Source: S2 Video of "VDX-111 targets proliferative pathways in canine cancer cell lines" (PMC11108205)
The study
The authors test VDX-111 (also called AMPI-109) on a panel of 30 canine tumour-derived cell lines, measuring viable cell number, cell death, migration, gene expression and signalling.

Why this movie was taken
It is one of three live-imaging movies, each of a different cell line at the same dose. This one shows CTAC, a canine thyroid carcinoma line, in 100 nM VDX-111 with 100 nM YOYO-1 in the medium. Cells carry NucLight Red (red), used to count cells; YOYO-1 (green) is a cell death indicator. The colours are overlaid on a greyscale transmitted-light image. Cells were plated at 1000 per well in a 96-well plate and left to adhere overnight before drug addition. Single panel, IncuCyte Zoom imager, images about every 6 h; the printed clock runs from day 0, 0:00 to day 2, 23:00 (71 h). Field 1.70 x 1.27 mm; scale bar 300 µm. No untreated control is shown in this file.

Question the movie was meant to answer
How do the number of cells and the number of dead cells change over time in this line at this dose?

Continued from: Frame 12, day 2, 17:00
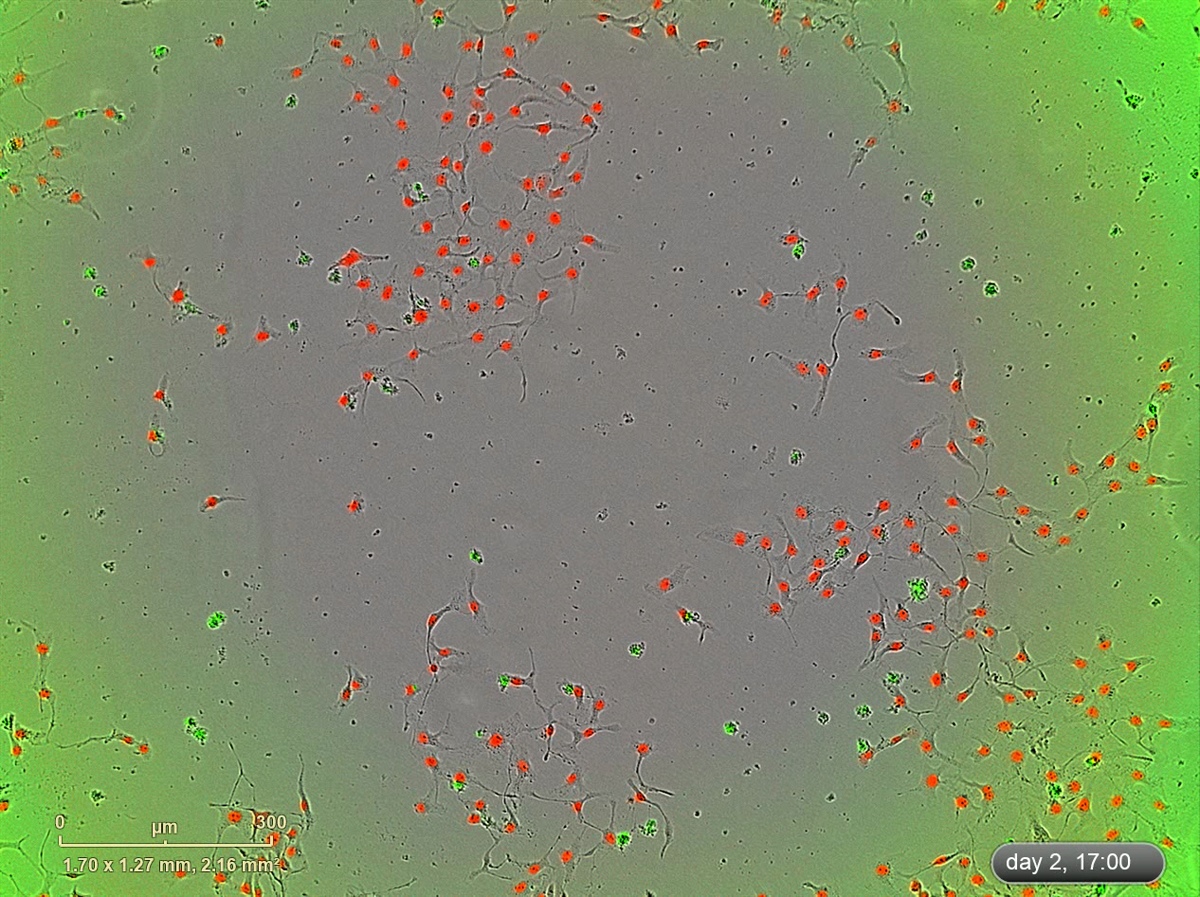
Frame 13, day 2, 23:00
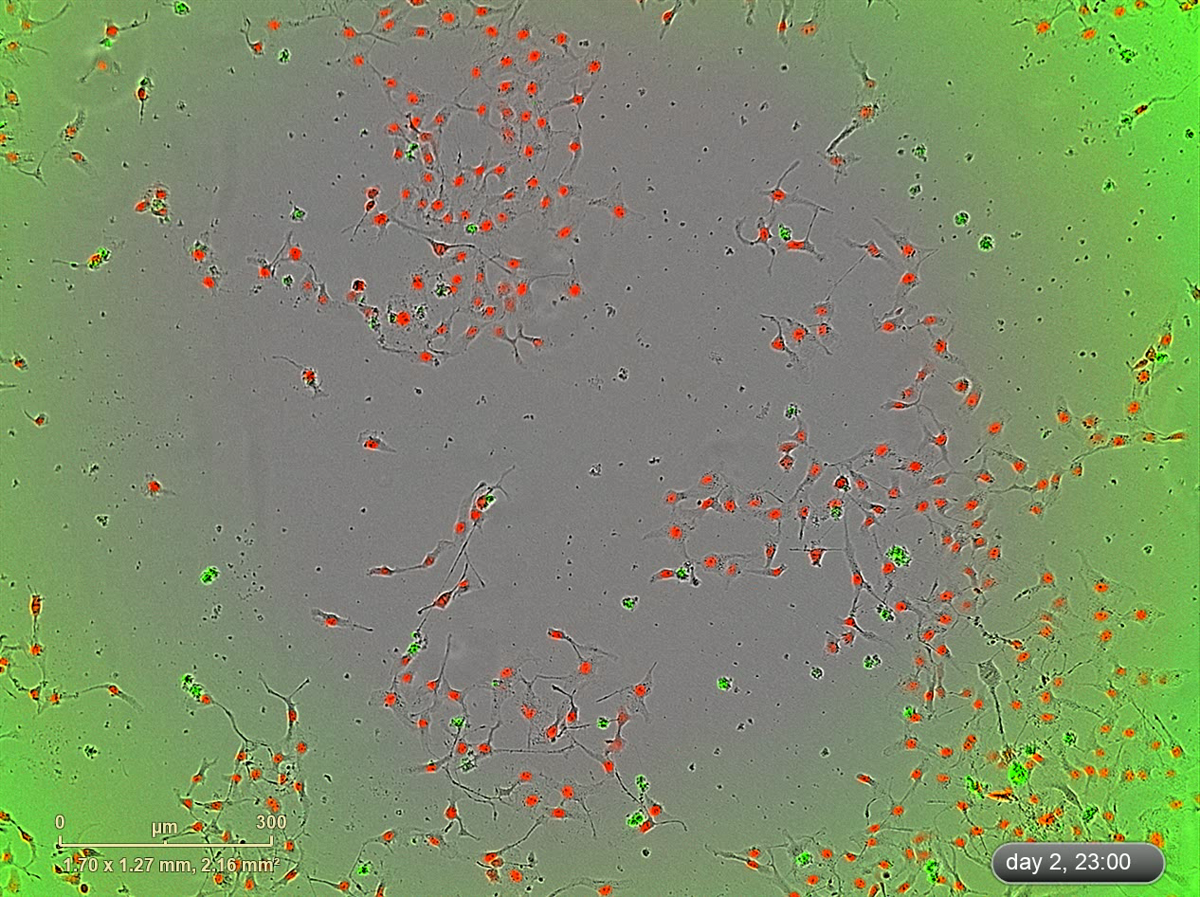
The CTAC survivors end the movie still expanding: nuclei carrying NucLight Red rise from about 255 to roughly 360. The field has shifted by about 65 µm, bringing in some already dense ground, but in the area visible at both times the rise is still over 40% in 6 h. This is about five times the starting count and ten times the low point. The rise since 23 h implies an apparent doubling time near 14.5 h, immigration included, so this population shows no lasting arrest. Whether it is resistant or the drug has waned remains open.

Death continues as a minor loss. In the dense lower colony, a large, diffusely YOYO-1-positive body appears where none was visible, beside an elongated body carrying both signals, probably recent membrane failure. Compact, bright-rimmed cells at the upper colony's flank exclude YOYO-1; they could be in mitosis or early death.

Cells from the lower group have advanced to a previously free corpse, which is now displaced about 30 µm alongside them. Another corpse has shifted similarly among spread cells, further supporting dragging or uptake.

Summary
CTAC cells in this field pass through an early wave of death, then regrow from survivors. At 0 h about 70 spread, crawling cells carry NucLight Red and one obvious body is YOYO-1-positive. By 11 h only about 30 labelled nuclei remain beside about 45 YOYO-1-positive bodies, and most of these cells lost membrane integrity after 5 h. Some deaths begin with rounding, or with shrinkage and beading, and then YOYO-1 entry, which fits apoptosis followed by membrane failure, though a lytic route remains possible for others.

From 11 to 23 h division roughly balances death. Labelled nuclei then rise to about 65 at 35 h, 115 at 47 h, 205 at 59 h and 360 at 71 h. Daughter pairs respread and local groups fill in, so division probably drives most of this rise, helped by immigration. Survivors migrate, spread outward and link their colonies, while new deaths stay few and old corpses fade or are displaced.

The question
Cell number falls by more than half by 11 h, stays near 30–35 until 23 h, then climbs to about five times its starting value by 71 h. From 23 h the apparent doubling time is about 14.5 h in the ground visible at both ends. YOYO-1-positive bodies rise from one to about 45 by 11 h; roughly fifteen more appear by 23 h and few later, while the visible number drifts down to 30–35. The 0, 11 and 23 h frames show the loss and plateau; those from day 1, 11:00 to day 2, 23:00 show the recovery.

The movie answers clearly for living cells in this field, but partly for death: corpses fade, fragment and move, so visible YOYO-1 underestimates cumulative death. Without an untreated control, neither the killing nor the incomplete effect can be assigned to VDX-111. The two companion movies, of other lines at the same dose, differ: Bliley grows throughout, from about 70 to over 700 nuclei, and DH82 dips from about 70 to 40 before reaching about 170. The common set-up therefore does not kill every line, but these are not controls for CTAC.

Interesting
1. Survivors are clustered. At 11 h two thirds of the survivors' nearest neighbours are also survivors, against about 40% if survival were random among the cells and corpses present. Relatives may share a less sensitive state, or neighbours may protect each other. Clustering is measured; the cause is a guess. Barcode cells before treatment, vary plating density and re-treat regrown cells.

2. Death is concentrated in one wave, then growth is rapid. Selection, waning drug or a plating stress peculiar to this line could explain it. Vitamin D analogs can induce CYP24A1, which may degrade them [PMC8745402], but this compound acted without the vitamin D receptor in human breast cancer lines [PMC4941275], so that route is uncertain here. The time course is firm, its cause open. Add fresh drug at 24 h, measure drug in the medium and CYP24A1 expression, and include vehicle wells.

3. Living cells drag or take up corpses. One large corpse stays within about 10 µm while isolated, from 11 to 29 h, then shifts roughly 25–60 µm in every interval once cells touch it, while free corpses nearby move less than about 5 µm until cells reach them. Transport is well supported; engulfment is uncertain, though many non-professional cells can phagocytose others in culture [PMC6695441]. Confocal imaging with membrane and acid-sensitive corpse labels, with and without phagocytosis inhibitors, would separate uptake from adhesion.

